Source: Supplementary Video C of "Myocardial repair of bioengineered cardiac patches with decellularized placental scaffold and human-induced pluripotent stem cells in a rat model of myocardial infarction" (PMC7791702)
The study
The authors seed cardiomyocytes derived from human induced pluripotent stem cells (KS1 line) onto decellularized rat placenta to make a cardiac patch, and test its properties in culture and in rats after infarction.

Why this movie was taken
It is part of the in vitro optical mapping of the patch, here under 10 µmol isoprenaline (unit as in the caption); a companion movie shows a patch without stimulation. Cells carry the calcium dye fura-2 AM. Left: activation map, labelled dF, colour overlaid on a grey image; the colour scale is not given. Right: calcium trace from point (75,21), 819 ms and 6.154% per division, with a dashed vertical time cursor. Methods give 100 × 100 pixels, 1 mm², 8 ms/frame, 8 s; a figure legend says 2 ms/frame sampling. The printed clock reads 832 ms in the first frame and 800 ms in the last, so playback probably loops.

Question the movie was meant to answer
How does the calcium signal vary over time and across the patch during isoprenaline perfusion?

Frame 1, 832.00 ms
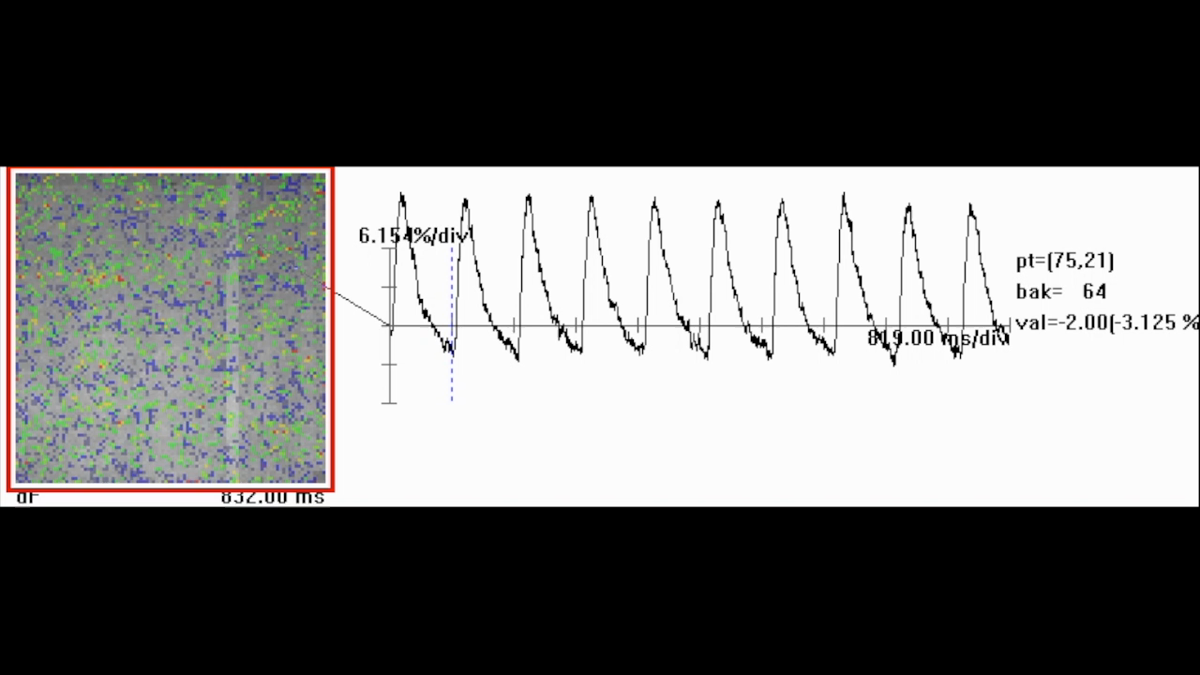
The patch is a sheet of human iPSC-derived cardiomyocytes on decellularized placental matrix, with fura-2 reporting cytosolic calcium over about 1 mm². In cardiomyocytes generally, each action potential opens L-type channels, and the entering calcium triggers ryanodine receptors to release more from the sarcoplasmic reticulum. SERCA and the sodium-calcium exchanger then clear it, while gap junctions carry excitation from cell to cell. Isoprenaline normally acts through β-adrenergic receptors, cAMP and PKA to quicken pacemaking, enlarge calcium entry and, through phospholamban, speed reuptake. The movie tests how this cycle runs across the patch under the drug.

At 832 ms the cells at the sampled point are in late diastole: calcium has been pumped down to its trough (−3.1%), and the cursor sits just before the second upstroke. Across the field, the dF signal is a scattered speckle with no coherent active region or front, as expected of noise around a resting level.

The full trace already shows ten regular transients about 0.84 s apart, roughly 72 per minute, each with a steep rise and slower decay, as release followed by clearance would produce. Amplitude is nearly constant, without alternans or dropped beats. In the companion unstimulated recording only one transient appears in a similar 8 s, so beating here is far faster. Isoprenaline would produce that difference, but it is not stated whether both recordings come from the same patch.

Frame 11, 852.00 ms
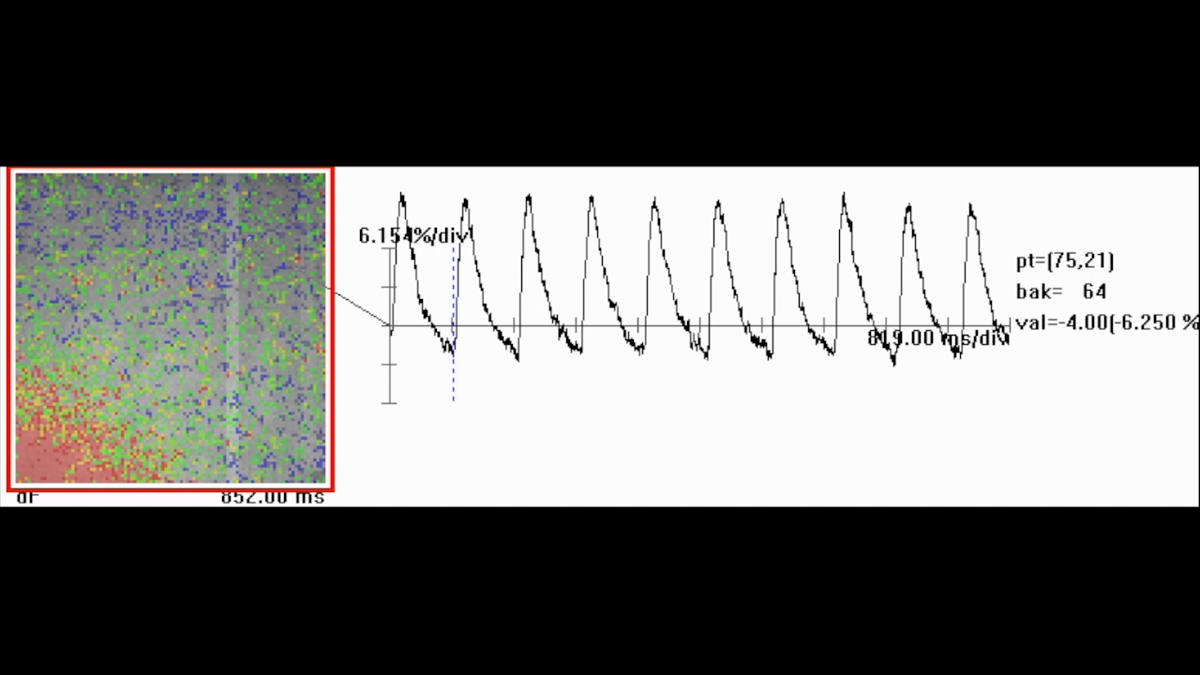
The second beat has begun. Cardiomyocytes at one corner of the mapped field are now releasing calcium, while cells at the sampled point, toward the opposite corner, are still in diastole. A dense zone of raised dF fills that corner within 20 ms, grading through a mixed border into unactivated tissue. That gradient fits cells near the corner firing first and those at its edge just starting their upstroke. The sampled point reads −6.25%, only two digital counts below the last reading, so it is still at its trough.

Elevated calcium spans a few hundred micrometres. In other cardiomyocytes, diffusion-driven calcium waves travel only about 0.1 mm/s, or roughly 2 µm in this interval. Electrical excitation through gap junctions, triggering local release, is therefore the likelier cause, though near-synchronous pacemaking within the corner could look similar. The pacemaker may lie there or outside the field, and isoprenaline's contribution cannot be separated here.

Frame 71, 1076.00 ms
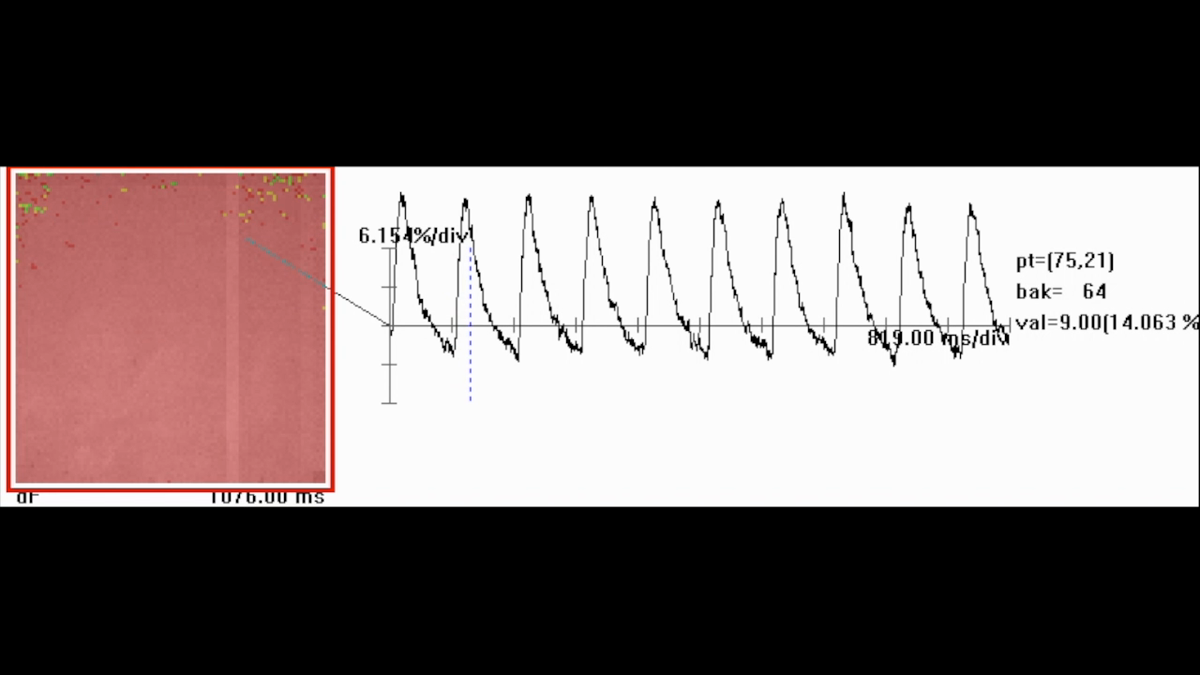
The beat has swept the whole mapped patch, and its cardiomyocytes are now moving from calcium release into clearance. Within 40 ms of the corner onset, raised dF had spread diagonally across most of the field, leaving only cells toward the opposite corner and far edge incompletely activated; by 936 ms nearly all had joined. If the field is 1 mm wide, the front moved at very roughly 20 mm/s, far too fast for a diffusing calcium wave. This ordered spread strengthens the case for gap-junction-coupled excitation.

At the sampled point, calcium rose to about 22% at 976 ms, then fell through 19% to 14%, probably as SERCA and the exchanger outpaced waning release. The map saturates, so its uniformity does not mean equal calcium. Cells along the far edge, among the last activated, are first to lose signal. They may clear sooner, but that region is dimmer, so smaller unnormalised dF could also explain this and exaggerate their delay.

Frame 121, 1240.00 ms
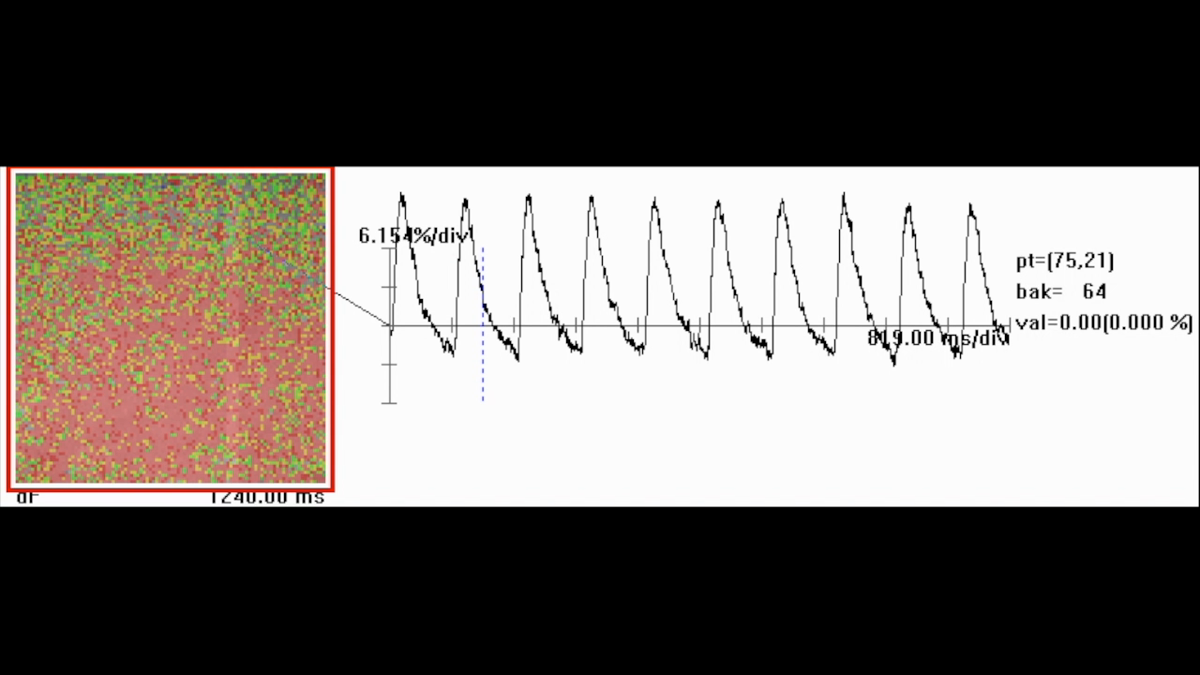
Cardiomyocytes across the patch are now clearing calcium, and relaxation is slower and more diffuse than activation. Loss of raised dF thickens from the far edge and works inward over 160 ms, with scattered drop-outs along the sides and then throughout, whereas excitation took most of the field within about 40 ms. There is no sharp front, as expected if each cell pumps down its own calcium after a nearly shared trigger.

The corner that fired first is not the first to recover, so this order does not retrace activation. The brighter central and lower tissue holds its signal longest, which favours the earlier caution that dF size, rather than faster clearance, sets much of the pattern.

At the sampled point, the plotted trace drops from about 14% to near 5%, well above its trough; the instantaneous 0% reading at 1240 ms falls below it as noise. Roughly half the transient is gone by 1160 ms, some 185 ms after the 976 ms reading near the peak. A lone 14% reading at 1180 ms is probably noise, not renewed release. SERCA, perhaps freed from phospholamban by isoprenaline, probably dominates, but the drug's share remains untested here.

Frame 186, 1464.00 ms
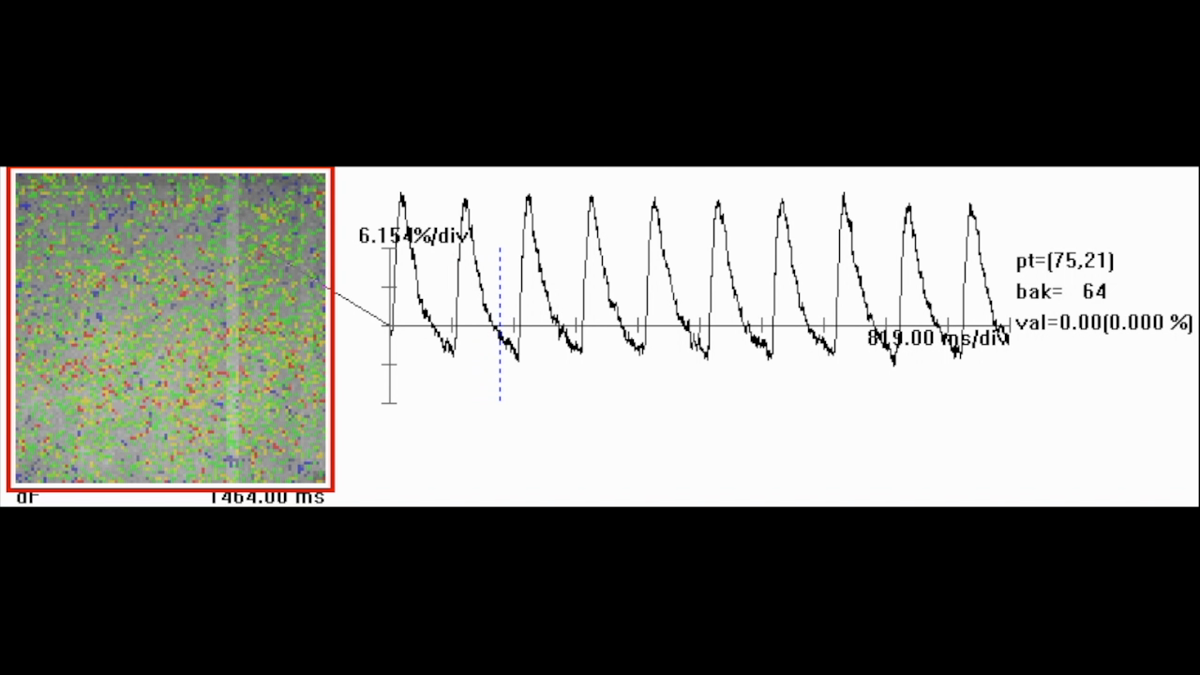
The cardiomyocytes across the patch are continuing clearance and moving into diastole. Raised dF thins throughout the tissue over about 220 ms. It persists longest in the central and lower cells, continuing the earlier order. By 1464 ms only scattered intermediate and high dF remains, so some residual calcium is probably still being cleared, and the first low values appear.

At the sampled point, the plotted trace slips just below zero and flattens, still above its trough, with the next upstroke roughly 240 ms away. This slow tail is expected because SERCA and the exchanger move less calcium as its cytosolic level falls, although dye buffering can also prolong it. In beating cells, this phase reloads the sarcoplasmic reticulum for the next release.

No coherent patch re-brightens, so there is no sign of an early extra beat or large spontaneous release, which strong β-adrenergic drive can provoke in other cardiomyocytes. Small local release would be lost in noise. Instantaneous readings swing from 4.7% to −7.8% around the plotted decline.

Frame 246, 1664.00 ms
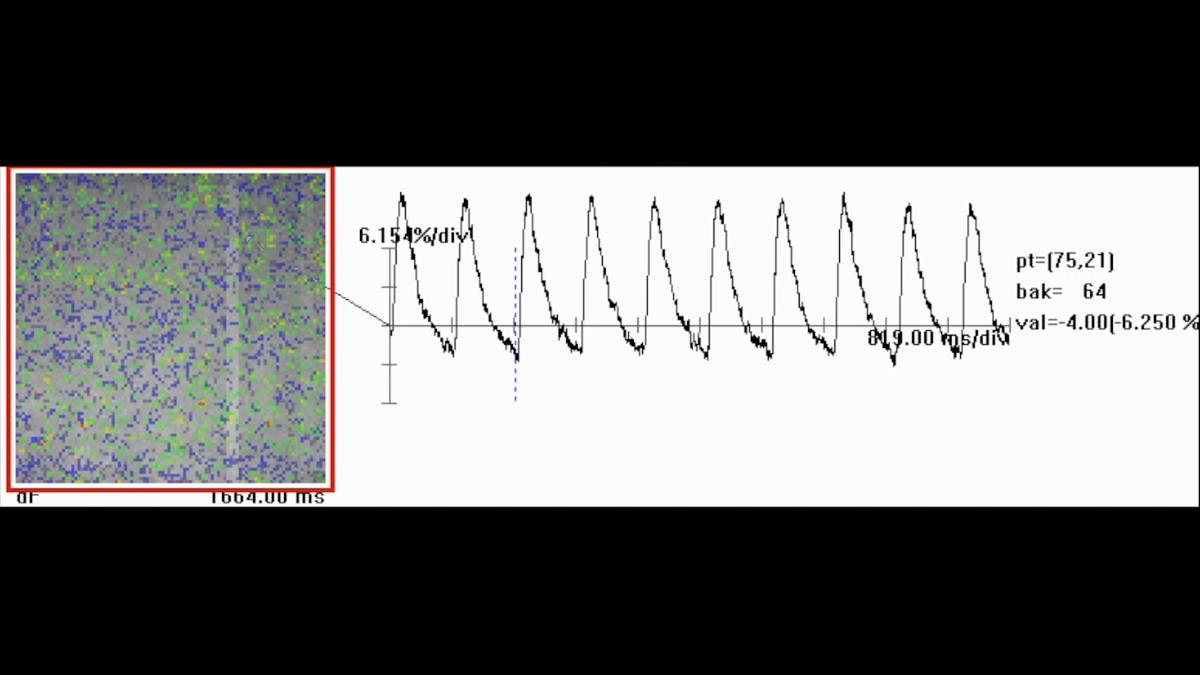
Cardiomyocytes across the patch complete diastole, drawing calcium down to its trough just before the third beat. Over 200 ms, higher dF values give way to low ones, first toward the far edge and then throughout, including the central and lower tissue that held signal longest. The speckle at 1464 ms therefore still carried residual calcium and was not only noise.

At the sampled point, the plotted trace drifts down by about 3%, roughly a tenth of the transient, and the cursor reaches the foot of the next upstroke. It shows no clear plateau, so the next beat probably arrives before clearance is complete. Similar troughs across ten beats argue against bleaching as the cause. The isolated 1.6% reading at 1624 ms is within the noise.

The corner that fired first remains quiet. In many pacemaking cardiomyocytes, HCN and sodium-calcium exchange currents would now be depolarizing the membrane, but this calcium map cannot show that.

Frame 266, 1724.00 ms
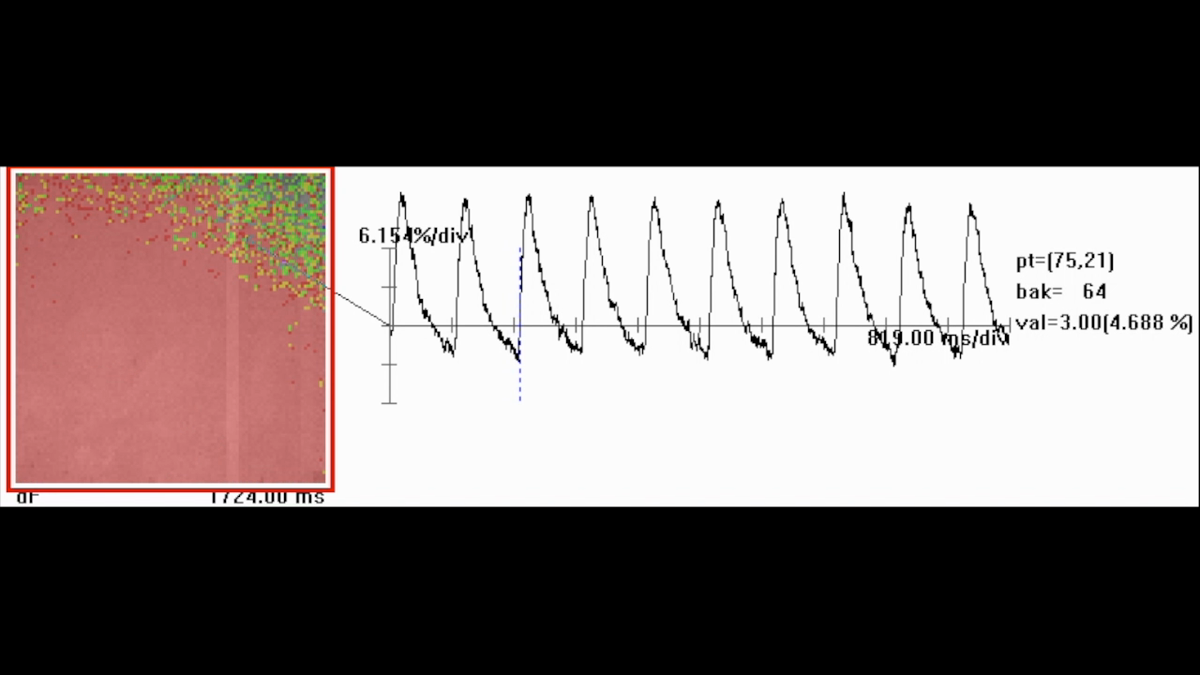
The third beat is crossing the patch from the corner where the second began. Its cardiomyocytes raise calcium first at 1684 ms; by 1704 ms a broad diagonal front has crossed about half the field, and by 1724 ms only cells toward the opposite corner and along the far edge lag. The same origin and direction about 835 ms later suggest a stable leading pacemaker in or beyond that corner, with the other cells probably driven through gap junctions.

At the sampled point, calcium goes from −7.8% to −3.1% to 4.7%. These cells begin release only as the front arrives, so the dim tissue does not explain all of their delay. The mixed border probably contains cells partway through their upstroke, blurred by noise.

The front again moves at roughly 20 mm/s, if the field is 1 mm wide. Native ventricle conducts at hundreds of millimetres per second, so immature or sparse coupling may slow it. Isoprenaline's effect on conduction speed cannot be judged: the unstimulated map jumps about 75 ms between updates, longer than the wave takes to cross.

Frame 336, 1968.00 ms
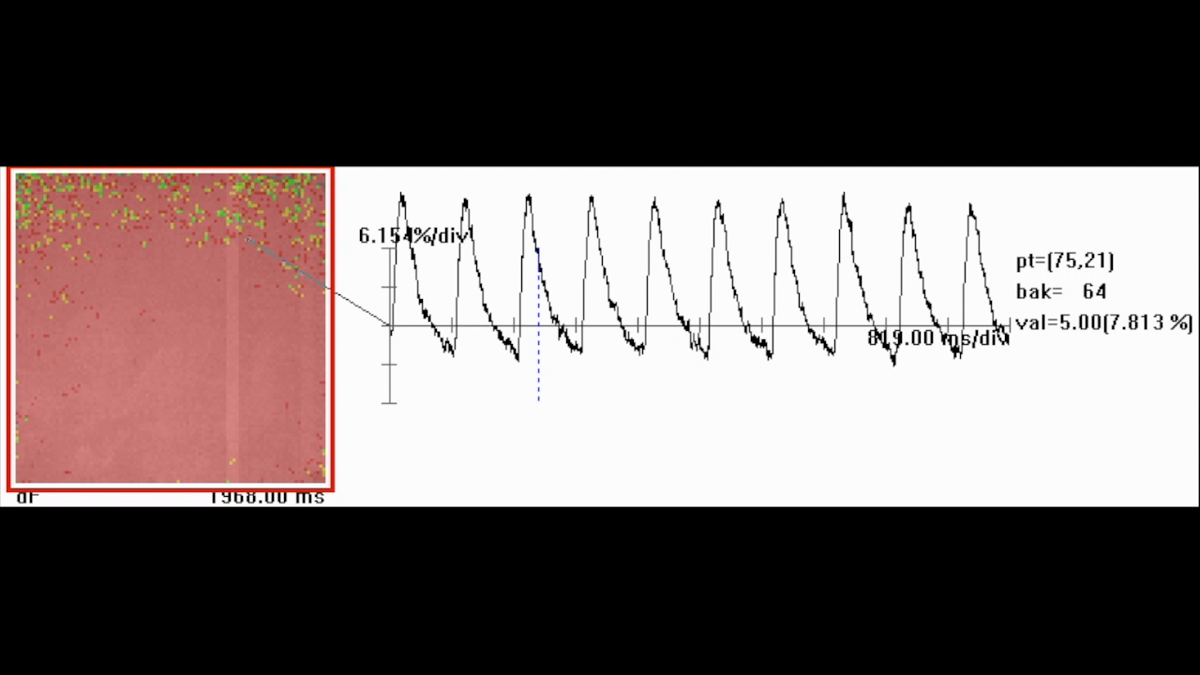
The third beat passes from calcium release through a brief peak into clearance. By 1768 ms only a few cells near the corner opposite the origin lag, and by 1808 ms essentially the whole patch has raised calcium.

At the sampled point, single readings jump from 4.7% to 20.3% by 1768 ms and stay near 19–22% through 1848 ms. The plotted trace climbs more evenly, from its foot near 1705 ms to a peak near 1850 ms, so release probably takes over 100 ms to reach its maximum. Calcium then falls. Readings of 10.9%, 17.2% and 7.8% straddle a smoother plotted decline, so the rebound is probably noise. The brief top probably marks release and uptake in near balance, before SERCA and the exchanger prevail as release channels close. About half the transient is cleared roughly 160 ms after the peak, much as in beat two.

Signal loss again starts along the far edge. It appears toward both ends, although one was activated before the other, so recovery does not simply follow activation order. That repeat points to a fixed regional difference, in clearance or dF size.

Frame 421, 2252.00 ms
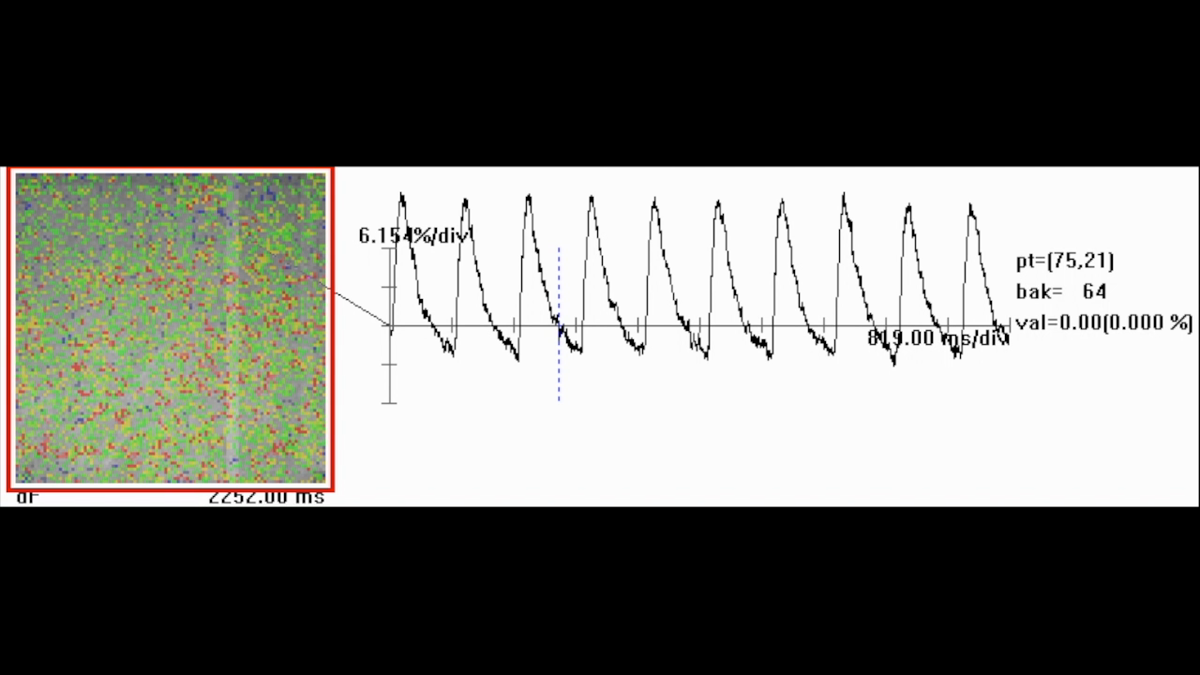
The cardiomyocytes are carrying the third beat through most of its clearance and into early diastole, with calcium falling more and more slowly. At the sampled point, the plotted trace drops from roughly 10% to about zero, steeply until about 2112 ms and then gently. SERCA and the sodium-calcium exchanger probably slow as cytosolic calcium falls. The 12.5% reading at 2008 ms lies within the usual scatter and shows no renewed release.

Across the patch, raised dF again fades from the far edge inward, and low values appear there first by 2212 ms. Central and lower cells retain signal longest, now as scattered remnants. Clearance takes more than 280 ms, against about 40 ms for the front to cross most of the field. Near 2068 ms, cells along both flanks have faded to a similar extent and ahead of the lower central tissue, although one flank fired before the other. Activation time therefore adds little to the fixed regional difference.

No coherent early release appears. The next upstroke is some 270 ms away, leaving time for the sarcoplasmic reticulum to refill.

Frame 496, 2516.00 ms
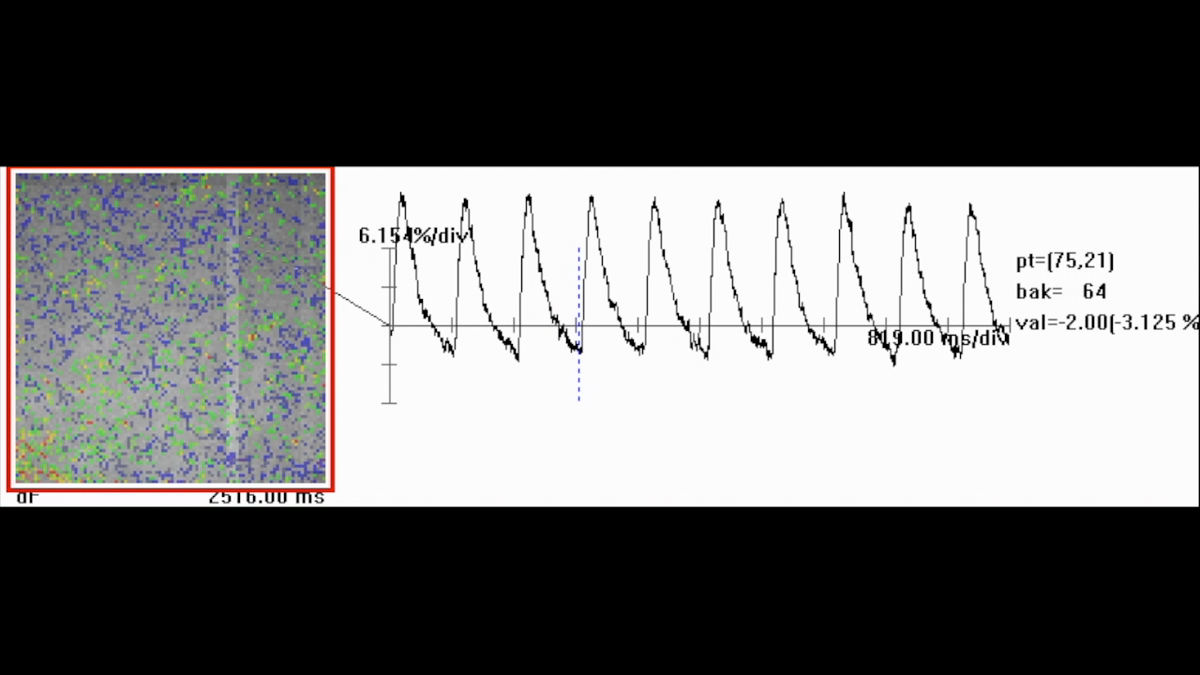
The cardiomyocytes finish diastole, and the fourth beat is just starting in the same corner that led the previous two. Low dF values spread from the far edge through most of the patch by 2432 ms, while some central and lower cells keep residual signal, as before. By 2516 ms a small cluster of raised dF has appeared at the leading corner, absent at 2456 ms, while the rest of the patch is still resting.

Early activity in this corner was seen at 852, 1684 and now 2516 ms, about 830 ms apart. This strengthens the case for a stable pacemaker in or beyond it. The small cluster probably catches the front earlier than in beat two.

At the sampled point, calcium eases from about zero to its trough, with readings of −3.1% at 2432, 2456 and 2516 ms and one lower excursion to −9.4% at 2476 ms. The plotted trace nearly levels there, so SERCA and the exchanger may be approaching balance with calcium leak and entry. In this cycle, clearance looks closer to complete than at 1664 ms.

